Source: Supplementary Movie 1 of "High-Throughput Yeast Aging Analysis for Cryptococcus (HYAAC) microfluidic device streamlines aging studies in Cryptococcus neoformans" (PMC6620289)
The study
The authors build a microfluidic device to hold individual cells of the pathogenic budding yeast Cryptococcus neoformans and follow them by microscopy as they age. Medium is pumped continuously through channels containing rows of small traps ("buckets").

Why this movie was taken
It is part of the basic description of the device. One C. neoformans cell is filmed in one bucket, in a single transmitted-light view with no fluorescent marker. The two rounded, roughly triangular outlines are the bucket walls; by design the gap between them is about 9 µm at the wide top and 3 µm at the narrow bottom outlet. Medium flows over the cell; the paper gives 10–15 µL per min and 37 °C for device runs, and a 40x objective for imaging. The strain and medium for this clip are not stated. No clock or scale bar is visible in the frames examined, and the frame interval is not given (the paper's time-lapses used 5 or 20 min, but it is unclear whether this applies here).

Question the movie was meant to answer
How does a single cell held in a bucket behave while medium flows over it?

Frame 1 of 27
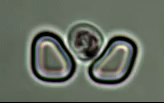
The system is a single *Cryptococcus neoformans* yeast, held in place by flow. A rigid chitin- and glucan-rich wall resists turgor pressure and keeps the cell round. In this species a hydrated polysaccharide capsule normally surrounds the wall, but it is nearly transparent without a counterstain such as India ink, so this view cannot show its thickness. The yeast divides by budding: polarized secretion builds a daughter at a small site on the wall, then a septum separates the two. Each division adds one generation to the mother's replicative age, so following aging requires keeping the mother while losing the daughters. The bucket should do this if flow presses the mother against an outlet too narrow for her and carries smaller daughters away. The clip tests whether she stays seated and keeps growing and budding.

At the start, the cell is seated between both walls just above the open outlet. Judged against the 3 µm design gap, she is very roughly 7–8 µm across. Her smooth, round outline suggests an intact, turgid cell, and no bud is visible, though one above or below her could be hidden. The dark, uneven interior probably reflects vacuoles, lipid droplets and other dense organelles, which cannot be distinguished without a marker. Viability is not yet shown; growth or budding would demonstrate it.

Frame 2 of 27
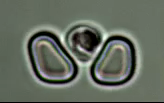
The yeast has probably rolled in the trap and now presents another side, because her contents and her outline change together. The dense material, previously spread in a broken arc reaching the lower side, is now a compact mass in the upper part of the cell, and a bright line separates it from a paler region facing the outlet. At the same time her upstream dome drops by roughly half a micron relative to the walls while her outlet-facing end stays put. Vacuoles could have fused or swollen and pushed the denser organelles aside, since yeast vacuoles can remodel within minutes, but that alone would not alter the cell's edge. A small change of focus could exaggerate the contrast.

Her lower end looks more tapered between the walls. This could be the end of a cell that is not quite spherical, or an early bud lying toward the outlet with the bright line near its neck, but no neck constriction is visible and the end has not advanced into the gap. Her overall size has not increased, so growth and viability remain unproven.

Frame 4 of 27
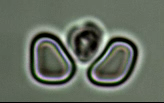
The cell has probably rolled again, swinging a protrusion on her surface round to the open, upstream side. A small rounded lobe with a cleft at its base projects very roughly 1 µm beyond the former dome in a single interval, while her outlet-facing end stays where it was, and it then persists as a broader swelling without extending further. A bud enlarging by polarized secretion and local wall loosening should keep extending, whereas this lobe arrives fully formed and the internal pattern changes with it. Without the frame interval, rapid budding cannot be excluded, and the lobe itself could be an older, attached bud, the cell's own pointed end, or a second cell lodged over her.

Her dense contents first reach toward the lobe and then form a ring around a bright center, possibly a vacuole. The bright line near the outlet is gone and dense material extends into the tapered end, weakening the earlier suggestion of a bud there. She remains seated; proof of budding needs continued enlargement or separation of the lobe.

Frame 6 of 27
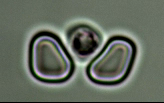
The yeast keeps turning in the trap, so her upstream lobe passes out of view rather than growing. The lobe loses its cleft and is replaced by a smooth dome, which a yeast would not achieve by retracting a walled bud. At the same moment her dense contents return to a broken arc reaching toward one wall and the outlet, a close repeat of the arrangement at frame 1. A shape and an internal pattern that come back together point to one solid cell seen from recurring angles. An overlying cell that washed away would explain the lost lobe but not the returning contents, and no departing cell is visible.

The contents then appear as a compact, round, dark-rimmed body inside a larger, paler outline. This is probably a more end-on view, since her outline is also about 15% shorter than when the lobe showed. Its own round edge also fits mother and bud stacked in depth. Capsule could contribute to the pale margin, though this view cannot identify it, and focus could alter the apparent layers. Retention is supported; growth and division remain unproven.

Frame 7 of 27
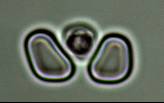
The yeast remains held above the outlet and has probably turned only a little further, because the two-layered arrangement persists: a compact inner body nested within a larger, paler outline that domes upstream. Its persistence makes a passing cell or brief focus shift less likely, but still does not distinguish a mother and bud stacked in depth from one cell with a pale layer around dense contents. Neither outline has enlarged, and no neck or septum is visible, so there is still no evidence of bud growth.

The main change is inside. The dense material, previously a ring thinnest on its upstream side, now closes across that side with a flattened edge, leaving a bright cap beneath the dome. After the whole-cell turns already seen, a slight further roll is the simplest cause, although a vacuole that shifted or changed shape could also displace the organelles and a small focus change could add to the contrast. The inner body tapers toward the outlet, but her ends shift by no more than about half a micron against the walls, so this need not mean the cell is being squeezed.

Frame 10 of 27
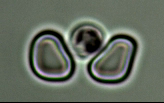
The yeast probably turns end over end in the bucket, so the protrusion seen upstream around frames 3–4 now points into the outlet. Her outlet-facing end reaches about 1.5 µm further in a single interval and ends in a small, dark, slightly pinched tip, while her upstream side is a smooth dome. Her full length matches that of the lobed view to within about 5–10%, and a bright spot in the contents stays on the same side, as expected for a turn about an axis running from wall to wall. In the next view the tip is gone and the compact, dark-rimmed body of frame 6 is back almost unchanged. Neither growth nor release of a daughter would restore an earlier view so closely, and no departing cell is visible; elastic squeezing would not rearrange the contents this way either.

By the end, the dense contents form a broad curve around a pale wedge on the outlet side, whereas the pale cap had been upstream. This fits a large vacuole carried around as the cell rolls, though organelle movement or focus could contribute. The pale outer layer now follows the inner body closely, which could be capsule, cytoplasm or an optical edge, and cannot be settled here.

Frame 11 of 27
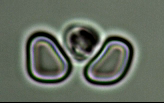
The yeast has probably rolled back to a side view like that of frame 2, while staying seated above the outlet with no clear growth. The dense material, which had curved around a broad pale wedge, now forms a blotchy, nearly closed mass around a grey center, with the pale region reduced to a bright crescent on the outlet side and a small pale cap beyond it. The mass, bright line and tapered cap recur together, and her length matches that earlier view within a few per cent, which favours fixed contents seen from a recurring angle. A vacuole that shifted or changed shape could displace the organelles too, but would be less likely to rebuild the same pattern; focus may alter the contrast.

The cap tapering into the gap could be a small bud or the cell's own edge and surrounding layer fitted between the walls. No neck or septum is visible, and the cap reaches no further toward the gap than it did at frame 2, so bud growth is not supported. The whole bucket moves with the cell, so its displacement is not cell motility.

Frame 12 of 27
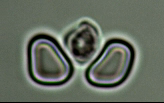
The yeast turns her protrusion back to the open, upstream side. A small, pointed lobe now projects there, with a dark curved edge of its own and a notch separating it from a shoulder beside it, where the previous frame showed a smooth dome. Her dense contents are drawn out along the flow axis around a bright spot, much as at frames 3–4 when a lobe last pointed upstream. Because the lobe and the internal pattern return together, one lasting protrusion turning in and out of view is more likely than a series of new buds, although without a frame interval successive buds cannot be strictly excluded.

Her length here is within about 8% of the earlier lobed views, a difference that a small change of viewing angle could produce, so no enlargement of the lobe can be claimed. It could be an attached bud or her own pointed end. The pale outer outline is angular and uneven, which argues against a simple even capsule layer and leaves a bud or an uneven cell plausible. She remains seated; steady enlargement of the lobe would support budding.

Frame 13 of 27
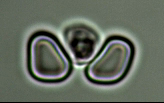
The yeast probably turns again, so that the upstream lobe is lost and her longer end swings toward the outlet. Measured against the walls, her outlet-side end advances by a little under 1 µm and its pale, dark-edged margin now spans the mouth of the gap, while the upstream side becomes a broad dome at the same level it had at frame 11. The body has therefore not clearly sunk deeper into the bucket; one end simply reaches further, as it did at frame 8. Some pressing by flow into the gap remains possible.

A walled bud would not be resorbed, so the loss of the pointed lobe and its notch does not fit growth. It has more likely turned round than detached, and no departing daughter is visible.

Her dense contents, stretched along the flow axis before, are now a compact ring around a greyer center, beneath a paler, mottled upstream region. That region could be a vacuole-rich part of the same cell or an overlapping bud; no septum distinguishes them.

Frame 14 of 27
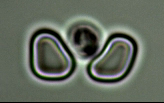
The yeast turns her rounder side to the outlet, and an earlier view returns. Relative to the walls, her outlet-side edge draws back by a little under 1 µm and the pale margin that spanned the gap is gone, while her upstream dome moves by only about a quarter of a micron. Her dense contents now fill a larger oval, with dark lobes around a greyer, vacuole-like center open toward one wall, an almost exact repeat of frame 5. Independent vacuole and organelle movement would hardly rebuild the same pattern, so rolling of a cell with largely fixed contents is the better reading. A small daughter lost through the outlet is possible, but none is seen leaving.

The dense contents again occupy the formerly mottled upstream region, but since the viewing angle has changed, this does not settle whether that region was part of the same cell or an overlapping bud. A smooth pale layer arches around the oval and could be capsule, organelle-poor cytoplasm or an optical edge. The outline shows no growth compared with frame 5, and no neck is visible.

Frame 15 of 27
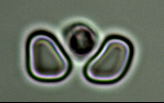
The yeast has probably rolled to a more end-on view and again looks like two nested rounded bodies, an almost exact repeat of frame 6. Her dense contents go from a lobed oval to a compact, nearly round ring around a greyer, vacuole-like center. Relative to the walls, her outlet-side edge draws back by about a third of a micron and her upstream dome rises by about half a micron, so a slightly different side now sits in the bucket. The ring's return in the same form makes a moving vacuole a weaker explanation; focus could sharpen the layering.

A crisp bright arc bounds the inner body upstream, and the zone beyond it is darker and thicker at one shoulder. A uniform capsule would not readily give this lopsided crescent. A mother and daughter stacked in depth, or one uneven cell viewed end-on, both fit. Her length is the same as at frame 6, so there is no growth to report, and with no neck or septum visible, division remains unproven.

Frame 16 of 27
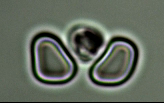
The yeast rolls back to the side view of frame 11, which returns here almost feature for feature. The compact ring of dense material gives way to a broad, blocky mass against one wall around a small grey center, with a bright wedge between this mass and the outlet and a grey, dark-edged tip beyond it. Her outline has the same length as at frame 11. Such a faithful return is what rolling of a cell with fixed contents would give; a vacuole that swelled or moved would be unlikely to restore every feature, though the bright wedge itself may still be a vacuole or other organelle-poor region.

The dark-edged tip facing the outlet reaches no further into the gap than it did at frame 11, so it has been turned into view rather than newly grown. A dark margin runs from the dense mass into this tip with no clear neck, which slightly favours the mother's own tapered end, though a small bud remains possible. The round edge of the inner body is no longer seen from this side. Growth and division remain unproven.

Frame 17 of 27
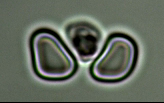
The yeast probably rolls again under flow, turning a slightly longer side between the walls. Measured against them, her outlet-side tip advances by about half a micron, but her upstream edge does not follow it toward the outlet, so she is not clearly seated deeper. The whole view closely repeats frame 13, with the same compact dark ring nearer the outlet, the same pale, mottled region upstream and the same shallow cap across the gap.

Her dense contents leave one wall to form this ring, the bright wedge shrinks to a line, and a pale region opens upstream. Rolling explains this exchange together with the changed outline and the return of an earlier view; a moving vacuole alone would do neither.

The round inner body lies beneath a lopsided, thick-shouldered dome, which keeps a daughter stacked in depth possible alongside one uneven cell. The outlet tip shows no neck and still looks more like her tapered end than a new bud. Growth and division remain unproven.

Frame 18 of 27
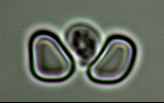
The yeast turns her protrusion fully into the outlet, repeating the view of frame 8. Her outlet-facing end reaches a further 0.7 µm or so toward the gap, while her upstream dome stays level with the walls. That end has changed from a broad, shallow cap into a narrow, dark-centered knob, slightly pinched where it meets the dense body. The view is also close to a mirror image, end for end, of the lobed view at frame 12, with the bright spot in the contents on the same side. This supports one lasting protrusion carried from upstream to outlet by turning about an axis that runs from wall to wall. It could be an attached bud or the cell's own pointed end; no septum is visible, and the knob reaches no further than it did at frame 8.

Her dense contents loosen from a compact ring into an elongated, granular oval around the bright spot, perhaps a small vacuole, and occupy most of the formerly pale upstream region. The inner body tapers smoothly under an even rim, which slightly favours a single egg-shaped cell over a stacked daughter from this angle. Bud growth would require the knob to persist and enlarge.

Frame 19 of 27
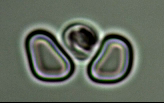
The yeast turns again in the flow, and the bud candidate facing the outlet fails its test of persistence. The narrow knob is replaced by a broad, smooth, rounded end, and that edge draws back about 1 µm relative to the walls, while her upstream dome stays nearly level. A walled bud would not be resorbed, so the knob, whether pointed end or attached bud, has most likely turned out of view. Loss through the gap is possible, but no departing daughter is visible.

Her dense contents gather into a thick mass against one wall around a grey center, with a crisp, oblique bright band separating them from a paler cap toward the outlet. This is nearly the same view as frames 2, 11 and 16, so she returns to a recurring set of orientations with her contents unchanged; focus could contribute to small differences. The band resembles a cell boundary, but the outline has no notch where it ends, so a vacuole edge seems likelier than a septum. Her length is within about 5% of those earlier views, so growth and division remain unproven.

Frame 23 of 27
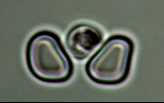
The yeast is most likely tumbling end over end in the bucket under uneven drag, with one protrusion on her surface. Her rounded lobe first points upstream to one side and then stands nearer the middle, without shortening. It then gives way to a smooth dome as a similar knob appears in the outlet, before neither shows. A bright spot stays on the same side of her contents as the protrusion switches ends, as expected if she turns about an axis running from wall to wall.

Each of these views repeats an earlier one: the two lobed views recall frames 3 and 12, the knob recalls frame 8, and she finishes as at frames 2 and 19, with the same dark mass and oblique bright band. Her length in matching views differs by no more than about 5%. Such faithful returns favour fixed contents seen from changing angles over vacuole movement. The contents may look darkest when her long axis points toward us.

The protrusion could be one attached bud or her own pointed end. It neither clearly enlarges nor detaches, so retention is supported but growth and division remain unproven.

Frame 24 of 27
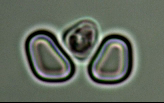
The yeast probably continues to tumble in the flow, turning from a shorter, more end-on view to a longer one. Her upstream dome becomes a lopsided, blunt lobe reaching about half a micron further beyond the walls, while her outlet-facing end hardly moves. The lobe lies toward the same side as at frames 3 and 20, with a sloping shoulder beside it, but it is shorter and lacks their clear cleft. She also resembles the rounder view of frame 9, so this looks like an intermediate angle with the protrusion partly turned toward or away from us. The added length cannot be counted as growth.

Her dense contents look somewhat less dark now that she appears longer, as expected for a turning cell, although focus could contribute. The oblique bright band near the outlet is gone, which fits rotation better than a septum.

The pale rim around her contents runs smoothly into the lobe, with no neck crossing it. This slightly favours her own pointed end, but an overlapping or attached bud remains possible. She stays trapped, with no daughter visibly released.

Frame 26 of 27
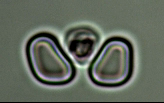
The yeast probably turns again in the flow, from a longer view back to a shorter, more end-on one. The upstream lobe gives way first to a smooth, broad dome, falling back a little over half a micron relative to the walls while her outlet-side end stays put. Both ends then lie perhaps a quarter of a micron closer to the outlet, a shift too small to call deeper seating. A walled bud would not be resorbed, so this again fits one lasting feature turning out of view; no daughter is seen leaving.

Her contents first become a cup open upstream, resembling frame 9, and then a very dark ring with a flat upstream edge beneath a pale cap. This second pattern closely repeats frame 7, which favours the same contents returning to view over a shifting vacuole. The darkening as she shortens also fits turning, though focus may contribute. How far she turned between views cannot be told from so few frames. She remains trapped, with growth and division still unproven.

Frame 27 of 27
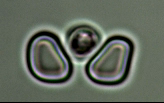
The yeast probably turns slightly further in the flow while staying seated, as her ends move less than half a micron relative to the walls. The flat upstream edge of her dense contents becomes a rounded ring around a grey center, perhaps a vacuole, inside a crisp circular rim. A darker, lopsided crescent lies beyond it. This closely recalls frames 6, 9 and 25, again fitting fixed contents seen from recurring angles, although focus could sharpen the layers. The rim could bound a mother or bud stacked in depth, or one uneven cell viewed end-on.

Across the movie, flow keeps the cell trapped but apparently free to turn. Successive frames are on average little more alike than frames taken at random, so she turns substantially between them and the rate cannot be read. Matching views differ in length by only about 5%, and no daughter is seen leaving. In rich medium *C. neoformans* makes a bud about every 75 minutes [PMC5137879], so a clip of seconds or minutes would show little growth, whereas one of hours should. Without the interval, the lack of growth says little about viability, and passive turning could occur in a living or dead cell. Retention is demonstrated; budding and aging are not.

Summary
A walled, turgid *Cryptococcus neoformans* yeast is caught between bucket walls that converge on an outlet narrower than she is. Flow holds her there, and uneven drag probably turns her. Times are frame numbers because the interval is unknown.

She begins round and seated (frame 1), with dense contents that probably include vacuoles, lipid droplets and other organelles. A lobe points upstream at frames 3–4, 12, 20–21 and 24, and a similar knob points into the outlet at frames 8, 18 and 22, each time giving way to a smooth outline. Walled buds do not normally retract, so these are better read as one lasting protrusion turning through view than as repeated budding. Her contents also return almost exactly to earlier arrangements: frame 14 repeats 5, 15 repeats 6, 16 repeats 11, 17 repeats 13, 18 repeats 8, 19 and 23 repeat 2, 20 repeats 3, 21 repeats 12, and 26 repeats 7. That strongly favours whole-cell turning over internal remodelling. The shifts of her outlet-side edge, up to about 1.5 µm, mostly reflect which end faces the gap. She ends trapped, with matching views differing in length by only about 5% and no daughter seen leaving.

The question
The movie answers this well for short-term behavior: the cell rolls repeatedly while flow holds her. She stays between the walls in every frame from 1 to 27 and never passes the outlet. The best evidence for rolling is the recurring internal patterns and the protrusion exchanging ends, upstream at frames 3–4, 12 and 20–21 but in the outlet at 8, 18 and 22. The frame 18 view is close to an end-for-end mirror image of the lobed views, which points to turning about an axis from wall to wall. Successive frames are on average little more alike than random pairs, so she turns substantially between frames and neither rate nor direction can be measured. The side view is followed by a lobed view four times out of five (after frames 2, 11, 19 and 23, but not 16), which only hints at a preferred direction.

Growth, budding, daughter removal and aging are not shown. In the paper's second movie, by contrast, buds stay in the outlet and enlarge over several frames before leaving. Bud emergence takes about 75 minutes per cycle in rich medium [PMC5137879], so this clip either spans a short time or follows a cell that is not dividing normally. Passive turning could occur in a living or dead cell.

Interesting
First, the cell turns without sticking to the walls. In *S. cerevisiae* traps, free rotation is a design aim because it lets mothers swing their buds downstream, where daughters can exit [PMC11657196]; rolling could serve the same end here. A smooth or hydrated capsule surface might help. I am confident of turning, but the capsule's role is a guess. Patchy wall labelling, several flow rates, and capsule-deficient versus wild-type cells would test both.

Second, the protrusion does not settle at the outlet, as a bud aligned by flow might. It could be an attached bud, a bud-scar region or her own pointed end; I cannot choose. Calcofluor white staining of chitin, with z-stacks and longer filming, could reveal a neck, septum or enlargement.

Third, a pale, often lopsided layer surrounds the dense contents (frames 10, 15, 27). It could be capsule, an overlapping bud, organelle-poor cytoplasm or an optical edge effect. My confidence in any one is low. Fluorescent anti-capsule antibody with a vacuole dye and z-stacks would separate them.

